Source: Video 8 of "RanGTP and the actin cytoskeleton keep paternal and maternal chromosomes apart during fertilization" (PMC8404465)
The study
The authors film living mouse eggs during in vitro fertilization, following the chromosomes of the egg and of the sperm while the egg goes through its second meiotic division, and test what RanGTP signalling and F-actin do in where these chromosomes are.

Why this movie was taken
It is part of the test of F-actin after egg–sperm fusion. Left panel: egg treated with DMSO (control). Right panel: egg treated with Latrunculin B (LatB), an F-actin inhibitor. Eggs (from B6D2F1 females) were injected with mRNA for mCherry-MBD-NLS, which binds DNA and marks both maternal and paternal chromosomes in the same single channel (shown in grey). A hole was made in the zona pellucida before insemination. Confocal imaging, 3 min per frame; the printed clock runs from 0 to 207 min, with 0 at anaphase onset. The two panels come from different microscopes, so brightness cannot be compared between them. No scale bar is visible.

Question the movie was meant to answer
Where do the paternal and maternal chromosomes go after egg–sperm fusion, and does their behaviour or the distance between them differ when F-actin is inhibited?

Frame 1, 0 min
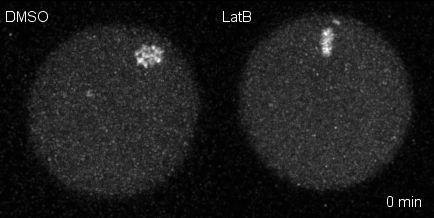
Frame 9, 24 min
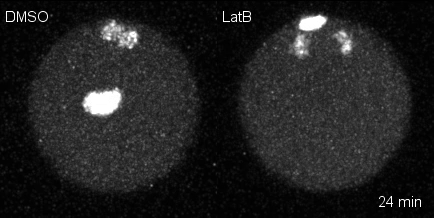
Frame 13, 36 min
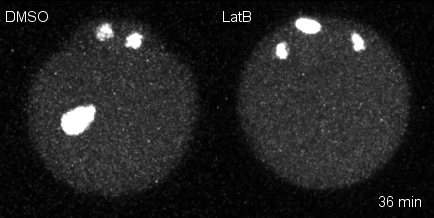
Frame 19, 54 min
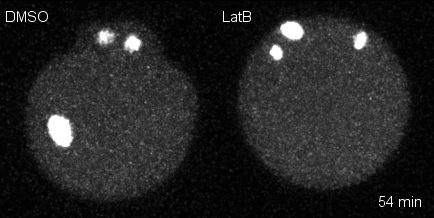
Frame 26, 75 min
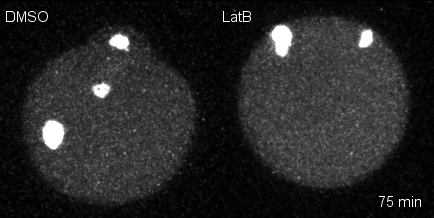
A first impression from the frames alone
Presumed sperm chromatin lies at the cortex directly over the meiotic spindle from the first frame. Seen: the small body sits at the outer end of the edge-on plate at 0 min and is between plate and surface by 9-15 min. Known: in mouse eggs the cortex over the spindle is a smooth, actin-rich domain where sperm seldom fuse. Inference: if LatB was present before fusion, loss of the actin cap or of the surface pattern may have permitted fusion there. If so, the main effect could be on fusion site and not only on later chromosome movement. Chance, the zona hole position, or sliding before filming could also explain it.

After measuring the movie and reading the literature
Sperm entry near egg chromosomes without F-actin
In one egg treated with an actin inhibitor, the sperm DNA first lights up in line with the egg's own chromosomes in the flattened image, but its true depth is unknown and the paper already reports that this inhibitor shifts sperm fusion closer to the egg chromosomes, possibly helped by where the hole in the egg coat was made.

A mouse egg normally takes in sperm away from its own chromosomes. The first reader saw sperm DNA directly over the maternal plate in the LatB egg and suspected an effect of F-actin loss on the fusion site.

The decisive test, a 3D angle, cannot be run on this flat movie, and there is only one LatB-fertilized egg to look at. In projection the observation holds: in frame 1 a faint body lies at the surface 6 degrees in-plane from the plate and 8.6 um from its centre, and it stays within 8 degrees through frame 8. It is sperm DNA: its area grows from 39 to 392 pixels in step with the DMSO sperm, and Fig. 7B marks it as paternal. Label appears where a sperm is bound (Fig. S1A), so the body is probably near its fusion site.

Whether it is truly over the plate is open. Plausible depths allow 8 to 47 degrees. No LatB trace in Fig. 7C starts closer than about 16 um, while this egg's projected distance is 8.4 um at anaphase. The best-fitting trace starts near 28 um, but it needs a fast depth change and exceeds my geometry range. I give 60% to an angle of at least 30 degrees.

The inference is the paper's own. In Fig. 5D, LatB raises fusion at 30-60 degrees from about 1% to about 44%, with only two LatB points below 30 degrees. The authors warn that the zona hole biases entry toward the spindle side; DMSO eggs had holes too, so the hole alone does not explain the difference. LatB removes the actin cap (Fig. S5A), but a Juno-poor area remains while the ring around it breaks up. Bound sperm near the spindle are normally carried away before fusing (Fig. 3E), so failed transport is as good a mechanism as a changed surface. This movie cannot separate them.

That fusion site might be the main effect was raised by reviewer 3. After injection under the smooth region, 11 of 22 paternal sets moved away in DMSO and 0 of 16 in LatB, so F-actin also acts after entry. The natural-fertilization comparison in Fig. 7C remains confounded by entry site.

By eye, 0 of 5 untreated or DMSO sperm appeared over the plate. The finding is real in projection, unproven in 3D, and already published.

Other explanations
1. True fusion inside the spindle-overlying domain (<30 deg), about 40%. For: 6 deg in-plane; two such LatB points in Fig. 5D. Against: rare in Fig. 5D, and no LatB start below 16 um in Fig. 7C.
2. Failed transport before fusion rather than a changed fusion surface; cannot be told apart here. For: in untreated eggs, bound sperm close to maternal chromosomes move away before fusing (Fig. 3E; Video 4), and LatB blocks the ring thought to carry them. Against: no sperm tail is labelled in this movie.
3. Zona-hole position alone, about 10%. For: stated entry bias. Against: DMSO eggs of Fig. 5D also had holes, with about 1% at 30-60 deg.
4. First polar body DNA, <2%. It starts almost dark, grows in step with the DMSO sperm, and is labelled paternal.
5. Sliding after fusion, about 5%. The signal is just appearing in frames 1-2, and Fig. S1A shows signal appearing where the tail is bound. Movement before the signal appears is unseen.
6. Loss of the smooth domain as a whole. The actin cap is lost (Fig. S5A), but the LatB egg in V5 and Fig. 4 keeps a Juno-poor area over the pole; the ring breaks up and foci come as near as about 20-50 deg.

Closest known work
PMC8404465 (opened): nearest, the source itself; same egg and same inference, with a population map of fusion angles and an injection test separating entry site from later movement. Left as new: only that this egg's apparent 0-30 deg position is not singled out.
PMC7864974 (opened, passages): pronuclear migration and the actin-rich fertilization cone; later movement, no fusion-angle map in the passages read.
PMC2746308 (opened, passages): sperm chromatin induces its own cortical actin domain; no fusion-angle map in the passages read.
PMC11288632 and PMC10450504 (abstracts only): capture of sperm contents in C. elegans; Juno and CD9 in microvillar and microvilli-free membrane.
McAvey 2002 and Runge 2007 (not opened; cited): F-actin inhibitors do not block sperm fusion.

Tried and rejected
Polar body identity: rejected by growth in step with the DMSO sperm. Brightness: rejected, saturated from frame 3. Reading the 3D angle directly: not possible, only bounded under assumed depths. Matching to Fig. 7C: best trace found but with a misfit in depth change and starting distance, so kept as weak inference. First run of the distance script returned no output, repeated in a check. Literature searches found no independent map of mouse fusion angle under latrunculin.

